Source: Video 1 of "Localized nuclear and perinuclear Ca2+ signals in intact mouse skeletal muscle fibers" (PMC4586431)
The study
The authors enzymatically isolate living fibers from the interossei toe muscles of adult wild-type C57 mice (satellite cells may remain attached). They use confocal microscopy to look for brief local calcium signals and ask where these lie relative to nuclei, in isotonic solution and during hypertonic treatment.

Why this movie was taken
It appears to belong to the recordings that combine a calcium indicator with a membrane dye. Green is Fluo-4 (brighter when calcium rises); red is probably di-8-ANEPPS, which labels membranes, including the surface and the tubular system. It is a single merged panel with a yellow arrow added by the authors. The file has no caption, so it is unsure whether the fiber is in isotonic or hypertonic solution. Each image took 0.82 s to record; the playback interval and start time are not stated. The scale bar is unlabelled, probably 10 µm.

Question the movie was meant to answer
Does calcium change locally in the fiber during the recording, and if so where, how large and for how long?

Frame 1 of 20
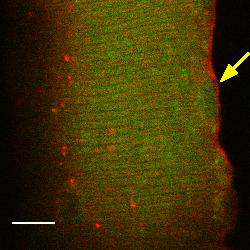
This is one living adult muscle fiber, a single multinucleate cell at rest, with calcium in its cytosol low and fairly even. The membrane dye outlines the sarcolemma as a sharp line along one flank. On the opposite side the fiber fades out, probably because the optical section leaves the curved cell there. Cross-bands perpendicular to the long axis repeat about every 2.0 µm if the bar is 10 µm, the length of a resting sarcomere. They fit the tubular system, which carries the surface membrane inward, and support that reading of the bar. The scattered dye-rich spots are probably membrane vesicles or surface infoldings.

In mammalian muscle, voltage sensors in the tubules normally hold the ryanodine receptors of the sarcoplasmic reticulum closed. Depolarization opens them throughout the fiber, and SERCA pumps then recover the calcium. In intact wild-type interosseus fibers, spontaneous local release is rare but becomes about four to five times more frequent in hypertonic sucrose [PMC2575405]. Nuclei lying just beneath the sarcolemma may be places where this control differs.

Fluo-4 would report such release as a confined brightening. None stands out at the sarcolemma beside the authors' arrow. Among the myofibrils, a few patches about 2 µm across are some 15-25% brighter than their surroundings, so small releases there are possible but not established. The membrane bends outward along this flank, which could reflect an underlying nucleus, an attached satellite cell or simply surface contour.

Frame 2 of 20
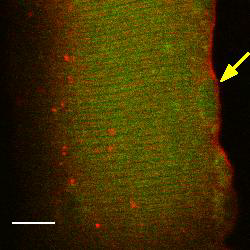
The fiber stays at rest: Fluo-4 shows no new calcium focus under the sarcolemma beside the arrow. The faint patches among the myofibrils have faded, as small releases would, and other equally weak ones are visible. None is strong enough to count as a release. The Fluo-4 edge of the fiber has not moved, so the cell has not visibly shortened, as it probably would if release had spread through it. The membrane dye can't test this, because it appears to be one reference image shown again behind the Fluo-4 signal.

One structural clue is a little clearer. Just inside the sarcolemma next to the arrow, a pocket roughly 9 µm long and 3-4 µm wide holds Fluo-4 signal but little membrane dye. A myonucleus would look like this, because tubules run around nuclei rather than through them, though a pocket of tubule-free cytoplasm or an attached satellite cell could too. Its Fluo-4 signal is not raised, so the pocket marks a possible nuclear site, not yet a calcium event.

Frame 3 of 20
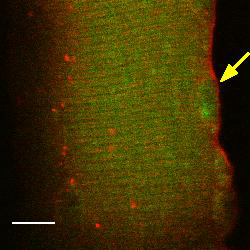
The fiber has now raised calcium locally: Fluo-4 brightens inside the pocket beneath the sarcolemma near the arrow, just inside its inner margin and toward the end away from the arrow. The focus is about 2 µm across at half height if the bar is 10 µm, with a weaker halo reaching about 2 µm from its centre. Its core shows roughly 1.6-1.7 times its resting signal, far above the noise, making it the first clear calcium event here.

Ryanodine receptors in sarcoplasmic reticulum bordering the pocket probably opened as a small cluster, with diffusion and SERCA uptake keeping the rise confined. The signal beyond about 3 µm is at its resting level and the fiber keeps its shape, which argues against an action potential, since that would release calcium throughout.

The position strengthens the link to a possible nuclear site, but IP3 receptors at a nuclear envelope, or a signal within a satellite cell, remain alternatives. One 0.82 s image cannot separate a spark lasting tens of milliseconds from a longer burst.

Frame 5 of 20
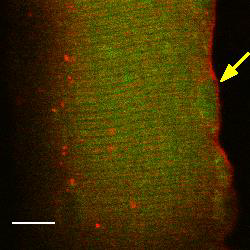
The fiber held the local calcium rise through a second image before clearing it. Fluo-4 at the same site first stayed nearly as bright, at about 1.5 times rest, with a weaker patch toward the pocket's inner edge. It has now fallen to roughly 15% above rest, leaving a faint remnant at the end that was brightest.

If the frames are consecutive scans, two bright images mean the site was active about 0.8 s apart, too long for a single spark of tens of milliseconds. Fluo-4 releases calcium within milliseconds, so the dye hardly accounts for the persistence. Ryanodine receptors beside the pocket may have stayed open or fired repeatedly, and the inner patch could be either spread or a second release. If the pocket is a nucleus, slow clearance also fits: its interior has no SERCA, so calcium must leave by diffusion or be taken up at the envelope.

The surrounding myofibrils show no matching wave and the fiber keeps its shape, so the release stayed local and stopped without recruiting its neighbours.

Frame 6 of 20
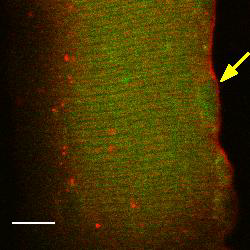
The fiber is clearing the last of the calcium beneath the sarcolemma slowly: Fluo-4 at the release site remains about 10-15% above its resting level, much as in the previous image. The strong phase has ended without a new focus. The small remainder is above the noise, so a few channels may still be leaking, or calcium may be lingering in a space where SERCA cannot reach it directly.

Deep among the myofibrils, a spot about 2 µm across now shows roughly 25% more Fluo-4 signal than usual, after a weaker rise there over the preceding images. That size would suit a small ryanodine receptor release, and the spot lies about 20 µm from the pocket, if the bar is 10 µm, too far for calcium diffusing from there. If real, it means that release is not restricted to the possible nuclear site, though a Fluo-4-accumulating organelle is also possible. The fiber's outline is unchanged, giving no sign of contraction.

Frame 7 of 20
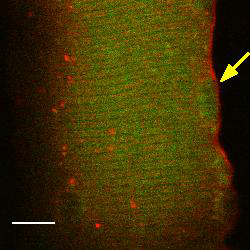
The fiber is nearly back at rest, with no strong calcium release in this image. The small Fluo-4 spot deep among the myofibrils has faded to a level that can't be told from noise. A brief opening of a few ryanodine receptors, then diffusion and SERCA uptake, would vanish this fast.

The release site in the pocket beneath the sarcolemma has not refired, but Fluo-4 there is still slightly above its pre-release level, as it has been for three images. This slow tail contrasts with the sharp fall from the bright phase. Lingering calcium in a space without SERCA would produce it, as would a weak continuing leak. The tail is strongest at the release site, while the end of the pocket nearest the arrow is already at rest, which argues against calcium having filled the whole space. The release otherwise ended on its own.

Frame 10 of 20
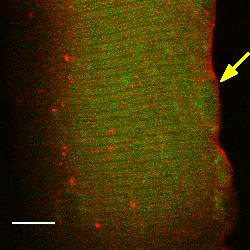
The fiber is holding calcium, or at least Fluo-4 signal, slightly raised at one small site deep among the myofibrils. Fluo-4 has brightened again at the earlier spot, about 20 µm from the pocket if the bar is 10 µm, and has stayed about 20% above its usual level for three images in a row, compact at first and now more diffuse. Repeated brightening at one place makes chance noise unlikely.

Its cause is still open. A few ryanodine receptors could be firing repeatedly or leaking there, with SERCA and diffusion limiting the spread. Single sparks don't last through images 0.82 s apart, so a structure that accumulates Fluo-4, such as an organelle, is also possible.

The pocket's slow tail has now ended, with its release site back at the pre-release level and no new focus. A tiny Fluo-4 point at its far end, under the sarcolemma, has held the same place since the start. The fiber's outline is unchanged, so neither site has triggered visible contraction.

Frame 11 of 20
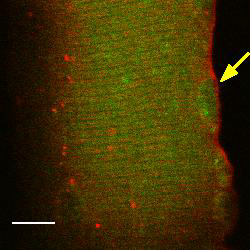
The fiber has released calcium again at the pocket beneath the sarcolemma. Fluo-4 shows a compact focus about 1.4 µm across, its core roughly 1.5 times rest, which was absent one frame earlier. It lies within about 0.3 µm of the first release, just inside the pocket's inner margin toward the end away from the arrow. The rest of the pocket rises little if at all.

A return to so nearly the same point means that one fixed site is favoured, where release channels reopened after the first release had cleared. A spot this small, where the pocket meets the myofibrils, fits a few ryanodine receptors in the bordering sarcoplasmic reticulum. IP3 receptors in a nuclear envelope could look similar, and the recurrence doesn't show that the pocket is a nucleus.

The deep spot remains in place, about 25% above its usual level and compact again. This persistence favours a Fluo-4-rich structure or a sustained leak over a single spark. Fluo-4 shows no rise bridging the two sites and the fiber's outline is unchanged, so nothing suggests a propagating wave or contraction.

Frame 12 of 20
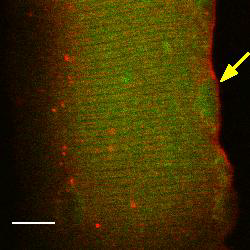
The fiber is ending the second release at the pocket. The compact Fluo-4 focus has softened, but the same site is still about 25% above rest, with a weaker rise around it and little change toward the arrow. Like the first release, it leaves a lingering signal, but here the strong phase filled one image instead of two. A few ryanodine receptors that opened and mostly closed, with diffusion and SERCA uptake clearing the calcium, would do this. The remainder could be calcium slow to leave a space without SERCA, or a few channels still open.

The deep spot stays bright while the pocket's focus fades. Such different time courses make a shared cause unlikely, and they still favour a Fluo-4-rich structure or a sustained leak at the deep site. The myofibrils between the two sites show no rise, and the fiber's outline is unchanged, so the release recruited neither a wave nor visible contraction.

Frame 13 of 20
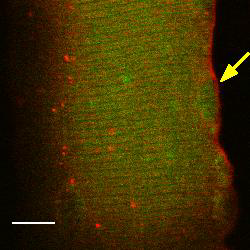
The fiber is settling back toward rest at the pocket: Fluo-4 at the release site has dropped from about 25% to about 12% above its resting level, and no focus has returned. The decline continues the fall from the second release, as calcium would if it were leaving by diffusion and by SERCA uptake in the surrounding reticulum.

The deep spot stays bright and compact at the same place while the pocket fades. Persistence in a fixed position continues to favour a Fluo-4-rich structure or steady leak over single sparks.

The tiny point under the sarcolemma at the pocket's far end is also in its usual place. It has been there since the start and has not followed either release, so it is probably a small Fluo-4-rich organelle or vesicle. The fiber's outline is unchanged.

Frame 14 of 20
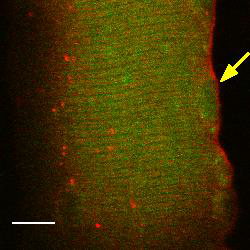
The fiber has made no new calcium release at the pocket, but the second release has not fully cleared. Fluo-4 at its site is still about 12% above rest, the same as one image earlier, as in the slow tail after the first release. A weak leak through a few channels, or calcium lingering in a space without SERCA, could explain such a plateau. The signal is too small to separate them.

The deep spot keeps both its place and its brightness, about 25% above the usual level there, so it has now been raised for seven images in a row. A Fluo-4-rich structure or a steady leak both remain possible.

The tiny point under the sarcolemma at the pocket's far end is distinct, about 1 µm across. Because it persists while the release site quiets, it is more likely a small Fluo-4-accumulating organelle or vesicle than a spark. The fiber's unchanged outline gives no sign of contraction.

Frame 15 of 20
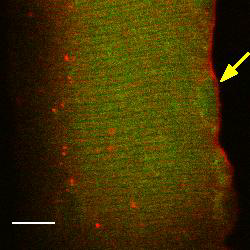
The fiber has lost the raised Fluo-4 signal at the deep site: the spot among the myofibrils, still fully bright in the last image, has fallen to its usual level within one image. The Fluo-4 edge of the fiber and the steady points beneath the sarcolemma have not moved, so a shift of the fiber is unlikely to explain the loss, though a small focus change can't be excluded. This abrupt end weakens the case for a fixed Fluo-4-rich structure, which should stay visible. A small leak or repeated ryanodine receptor openings that lasted several images and then stopped, with SERCA and diffusion removing the calcium, fits better.

The pocket's release site is down to about 8% above rest, with no new focus, so the tail of the second release is ending. Near the fiber's fading side, beside a dye-rich spot, a small patch is about a third brighter than before. Seen once, it is only a weak candidate for another release. The fiber's outline is unchanged.

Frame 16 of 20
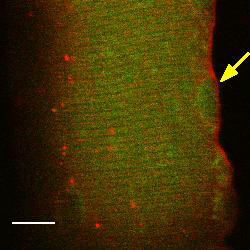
The fiber is at rest, with no calcium release that stands out from the noise. The pocket's release site has returned to its resting level, so the second release has fully cleared, about five images after it began. The weak patch near the fiber's fading side is gone too.

The deep site among the myofibrils has not brightened again, and Fluo-4 there is no higher than in the movie's first images. A second image without the spot strengthens the case for a temporary leak or repeated openings that stopped, over a fixed Fluo-4-rich structure, but doesn't settle it.

The tiny point at the pocket's far end is faint but still in its usual place, so it remains a likely Fluo-4-rich organelle or vesicle. The Fluo-4 edge of the fiber keeps its contour, giving no sign of contraction.

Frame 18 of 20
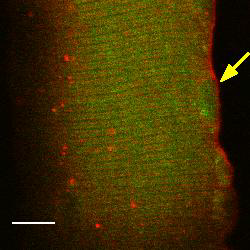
The fiber has released calcium a third time at the pocket beneath the sarcolemma. Fluo-4 brightens in a focus 1.5-2 µm across, its core about 1.5 times rest, just inside the pocket's inner margin near the end away from the arrow. The focus was absent one image earlier and clearly exceeds the surrounding noise.

Its centre lies within about 0.3 µm of both earlier releases. A return to one point after quiet images suggests a cluster of release channels that recovers and refires, its sarcoplasmic reticulum refilled by SERCA in between. The core is about as bright as in the second release and weaker than in the first. Ryanodine receptors remain the likely source, with IP3 receptors or a satellite cell still possible.

The myofibrils show no matching rise and the deep site is at its usual level, so it has stayed quiet. The tiny point beyond the pocket is unchanged, which again fits a fixed organelle. The fiber's outline is unchanged, giving no sign of contraction.

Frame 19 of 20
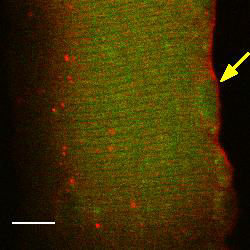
The fiber now releases calcium at a second, distant place while the third release at the pocket fades. A compact Fluo-4 focus has appeared near the fiber's fading side, about 3.5 µm from a dye-rich spot. It is about 1.6 µm across, with its core roughly 1.7 times the usual signal there. It was absent one image earlier and stands as far above the noise as the strongest release at the pocket. It looks dim only because that part of the fiber is dim. It lies about 34 µm from the pocket if the bar is 10 µm, so it is neither spread from there nor the earlier deep site. Ryanodine receptors opening in a small cluster would explain its size. The pocket is therefore a favoured release site, not the only one.

At the pocket, the bright focus has fallen to about 20% above rest. As after the second release, the strong phase filled one image and left a remainder, which diffusion and SERCA uptake are probably clearing. The tiny point beyond the pocket persists. The fiber's outline is unchanged.

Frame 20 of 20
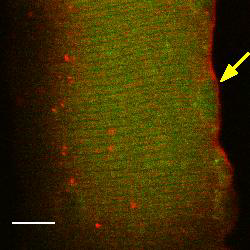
The fiber is back at rest at both sites. Fluo-4 at the pocket has returned to its resting level two images after the third release began, faster than after the first two. The distant focus near the fiber's fading side has gone within one image, as a brief release would once its channels close and diffusion and SERCA uptake restore the baseline.

Under the sarcolemma, where the flank bends outward beyond the pocket, a point about 1 µm across is slightly brighter. It has been there in every image, so it is probably a Fluo-4-rich organelle, though a small release beside it is possible. The point nearer the pocket also remains.

Over the movie, the pocket produced three clear releases from nearly one point, and the fiber produced another far away, all without a visible wave or contraction. This supports local, self-ending release, probably through ryanodine receptors. Whether the pocket is a nucleus, and whether osmotic stress drove the releases, remains unproven here.

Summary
This resting muscle fiber holds cytosolic calcium low by keeping ryanodine receptors mostly closed while SERCA refills the sarcoplasmic reticulum. Against that background, one site in a dye-poor pocket beneath the sarcolemma released calcium three times. The first release was strong in frames 3 and 4, the second in frame 11 and the third in frame 18. All three centres lie within about 0.3 µm. Each left a remainder at the same point, lasting about four images after the first two releases but only one after the third. Clusters of ryanodine receptors probably opened and closed there, with diffusion and SERCA uptake restoring baseline.

A fourth clear release appeared in frame 19 only, about 34 µm away near the fiber's fading side. A deep site among the myofibrils rose weakly from frame 3, peaked in frame 6, faded in frame 7, then stayed about 20-25% raised from frame 8 through 14 and fell abruptly in frame 15. Fluo-4 showed no propagating wave, and its edge along the fiber did not move. If the frames are consecutive 0.82 s scans, the movie covers about 16 s and the pocket's releases are about 6-7 s apart, but the real interval is unknown.

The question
Mostly answered. Calcium rose locally beneath the sarcolemma near the arrow in frames 3-4, 11 and 18, and far from it in frame 19. If the bar is 10 µm, which the 2.0 µm tubular spacing supports, the foci were about 1.5-2 µm wide at half height, with the signal at rest beyond 3 µm. Their cores reached roughly 1.7 times the resting Fluo-4 signal in the first release and in frame 19, and 1.5 times in the other two. These are display values, not calcium concentrations. The first release filled two images, so its site was active at least about 0.8 s if scans were consecutive; the others had one strong image each, and 0.82 s images can't resolve sparks.

The pocket's size and lack of membrane dye suit a nucleus, but the dye appears to be a single reference image, so it can't show changes there. Without a nuclear stain or stated solution, this movie cannot establish a nuclear origin or osmotic cause. Two companion recordings, whose second dye appears to mark nuclei, also show local rises at or beside such bodies, and one shows others elsewhere under the sarcolemma. Published rates for similar fibers [PMC2575405] predict roughly half an event in this area and time in isotonic solution and two in hypertonic sucrose. Four clear events lean toward osmotic stress, but three share one site and the interval is assumed.

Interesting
First, three releases came from nearly one point. This could be a channel cluster that refires after its store refills. I'm confident of the recurrence, but not of the channel. Fast line scans there, with ryanodine or IP3 receptor blockers and a nuclear stain, would test it.

Second, the first two releases left a slow tail of about 10-15% at their own site. Poor access to SERCA beside a nucleus, or a few channels staying open, would both do this. Confidence in the tail is moderate. Fast imaging of its decay, with SERCA slowed, would help separate them.

Third, the deep site stayed raised for seven images and then stopped within one, unlike the pocket's brief events. A sustained leak or repeated openings fits better than a fixed organelle, with moderate confidence. By contrast, two small points beneath the sarcolemma beyond the pocket persist throughout and are probably Fluo-4-rich organelles. Mitochondrial and lysosomal markers, ryanodine receptor block and BAPTA would distinguish leaks from organelles.

